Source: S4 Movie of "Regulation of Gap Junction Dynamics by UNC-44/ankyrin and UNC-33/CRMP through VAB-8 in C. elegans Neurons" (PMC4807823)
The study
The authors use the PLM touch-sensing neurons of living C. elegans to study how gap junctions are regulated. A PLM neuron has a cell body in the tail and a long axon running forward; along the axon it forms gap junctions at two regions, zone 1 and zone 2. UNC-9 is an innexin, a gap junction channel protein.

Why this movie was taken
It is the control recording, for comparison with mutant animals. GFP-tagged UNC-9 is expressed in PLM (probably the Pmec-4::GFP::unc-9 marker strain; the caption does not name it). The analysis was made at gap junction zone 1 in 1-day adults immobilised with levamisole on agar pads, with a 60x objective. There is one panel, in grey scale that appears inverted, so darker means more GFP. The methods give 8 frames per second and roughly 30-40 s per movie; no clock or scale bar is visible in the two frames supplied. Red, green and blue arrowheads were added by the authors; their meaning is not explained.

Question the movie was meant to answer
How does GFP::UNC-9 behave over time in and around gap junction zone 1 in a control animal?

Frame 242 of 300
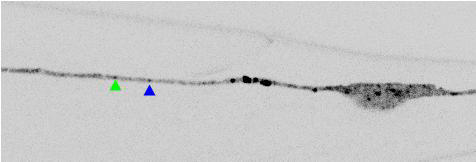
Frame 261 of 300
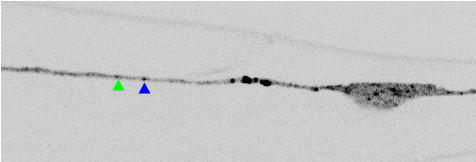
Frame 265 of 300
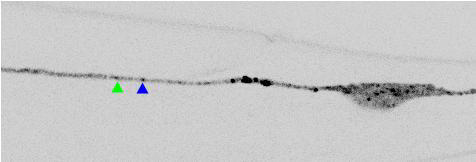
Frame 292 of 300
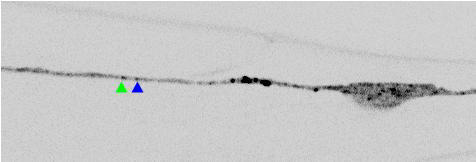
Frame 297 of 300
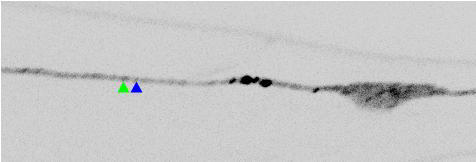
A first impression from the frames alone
A retrograde UNC-9 particle merges with a large plaque, whose edge later bulges and sheds or exposes a punctum. Seen: the tracked particle passes the small forward cluster and can no longer be told from the front edge of the large one. No particle clearly emerges on the soma side. The edge later protrudes forward, and a separate dot stands there in frame 300. Inference: the plaque edge may hold cargo arriving from farther forward, or release UNC-9. This would be a tether-and-release step seen on one particle. The identity of the punctum is a guess, and the separation rests on one frame after refocus.

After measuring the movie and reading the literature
Channel cargo enters a junction, then one leaves
In one living worm neuron, a moving speck of gap junction protein ran into the edge of a gap junction cluster and vanished; about two seconds later that same edge swelled, and in the last frame a speck of similar brightness stood apart from it, on the side the first had come from.

Three things cannot be tested here: whether the speck that came out is the one that went in, whether anything fused or was tethered, and whether this happens at other plaques. The claim is one event, at one plaque, in one animal.

How gap junction plaques exchange channels with moving carriers is usually inferred from counts and hour-long fluorescence changes. This control movie seems to catch one encounter. A GFP::UNC-9 particle ran toward the cell body, crossed the small forward cluster of zone 1 without pausing, stood clear of it in frames 226-227, touched the front lower edge of the large plaque in 228-230 and was gone by 231-232. The plaque edge then lay where it had been before. At frame 250 it jumped forward by over one pixel in one frame, with image sharpness unchanged, and stayed mostly out, with a partial retreat at 260-262. In 296-300 it moved farther forward, and in frame 300 an isolated dot stood there, with excess signal (about 1,850 in 299-300) near that of the incoming particle (about 1,710).

A bright isolated dot occurs in this gap only in frames 226, 227 and 300. Sharp frames before arrival show it in 0 of 27, and sharp frames during the bulge in 0 of 8. So the first reader's observation stands. But isolation is seen in a single frame, just after a defocus; the bulge was dimmer than a full particle until 299; and a mobile punctum elsewhere on the axon steps by as much, so the size of the step is not special. Four edges of the neighbouring clusters did not step comparably.

The simplest account, at about 0.45, is that the carrier stopped at the edge and turned back. Release of a different carrier from the plaque is the main rival. No exit toward the soma was found, though a planted particle exceeded background only modestly (146 against at most 135). 'Merging' and 'tether' are inferences. The two mutant movies give 0 of 2, and neither is a fair test.

Fig 4A of the paper is a kymograph of this recording and, enlarged, contains the unmarked edge step. The text reports balanced traffic and puncta that change direction; Fig 6 draws arrival and departure as separate steps. The nearest later study reports UNC-9 puncta leaving larval PLM junctions in both directions. Both kinds of event are known; what remains new is one linked sequence. Raw unsaturated data, longer control recordings and photoconversion of incoming particles would settle it.

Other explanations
1. Plaque-derived release: incoming cargo stays, a different UNC-9 carrier departs. For: UNC-9 leaves zone 1 (43% of photoactivated signal in 3 h). The plaque body does not shrink (49 px in 299-300 versus 46.1 +/- 0.8), but saturation makes that uninformative. Against: coincidence in place, time and brightness. ~0.25.
2. A different carrier from the soma passes through zone 1. For: traffic is bidirectional. Against: nothing visible approaching in frames 231-250; but the gap at x=253 is a weak detector (a planted particle raises it only from ~75 to ~93). ~0.12.
3. Edge remodelling, or a plaque subunit shifting. For: the bulge is not clearly resolved before 300, is dimmer than a particle, and partly retreats at 260-262; a mobile far punctum steps as much. Against: the final dot is isolated with the plaque front behind it. ~0.12.
4. Focus, drift or compression. For: defocus at 297-298 precedes isolation, and a shift of focal plane could expose a dot already there. Against: the step at 250 comes with no sharpness change; frames 295-296 are nearly as sharp (2051, 1988) as 299-300 (2220, 2098) without an isolated dot; neighbours do not move; no arrowhead near after 230. ~0.06.

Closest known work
Nearest, opened in passages: PMC13741927 (J Cell Biol 2026). Same: in larval PLM, HaloTag::UNC-9 puncta originating from junctions leave in both directions with similar frequency. Differs: departures scored in bulk at transient larval junctions; in the passages I read, no arriving particle is followed to a plaque and linked to a later departure.
PMC4807823 (opened; source): same movie, population counts toward and away. Differs: no linked single-particle sequence.
PMC5358335 (opened in passages): Cx43 accretes at plaque edges over 40 min. Same: edge as exchange site. Differs: mammalian connexin, bulk recovery, far slower.
Abstracts only: PMC4896261, PMC10399049 (plaque internalisation), PMC6829524 (Cx36 and tubulin).
Left as new: one linked arrival, hold and emergence at one adult plaque edge.

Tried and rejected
Edge scanned from the left failed because the small cluster's tail crossed threshold; replaced by scanning outward from the plaque. My first claim of an unbroken 47-frame bulge was narrowed: it partly retreats at 260-262. Sharpness on registered frames suggested that 299-300 were uniquely sharp; interpolation during registration confounds that measure, and raw frames do not support it. The step test failed for two plaque edges (values to 5.9 px are threshold jumps). Summed gap intensity was dropped: it was also high before frame 120 and in blurred frame 12 (2591). With a weaker dot criterion, faint dots did appear in the gap before arrival (e.g. frames 58, 129). A dark patch behind the rear cluster (~213-260) and a faint trace at x~286-291 both begin before arrival. Darkening between rear clusters in 224-230 goes with the arrowhead, so it was set aside as compression.

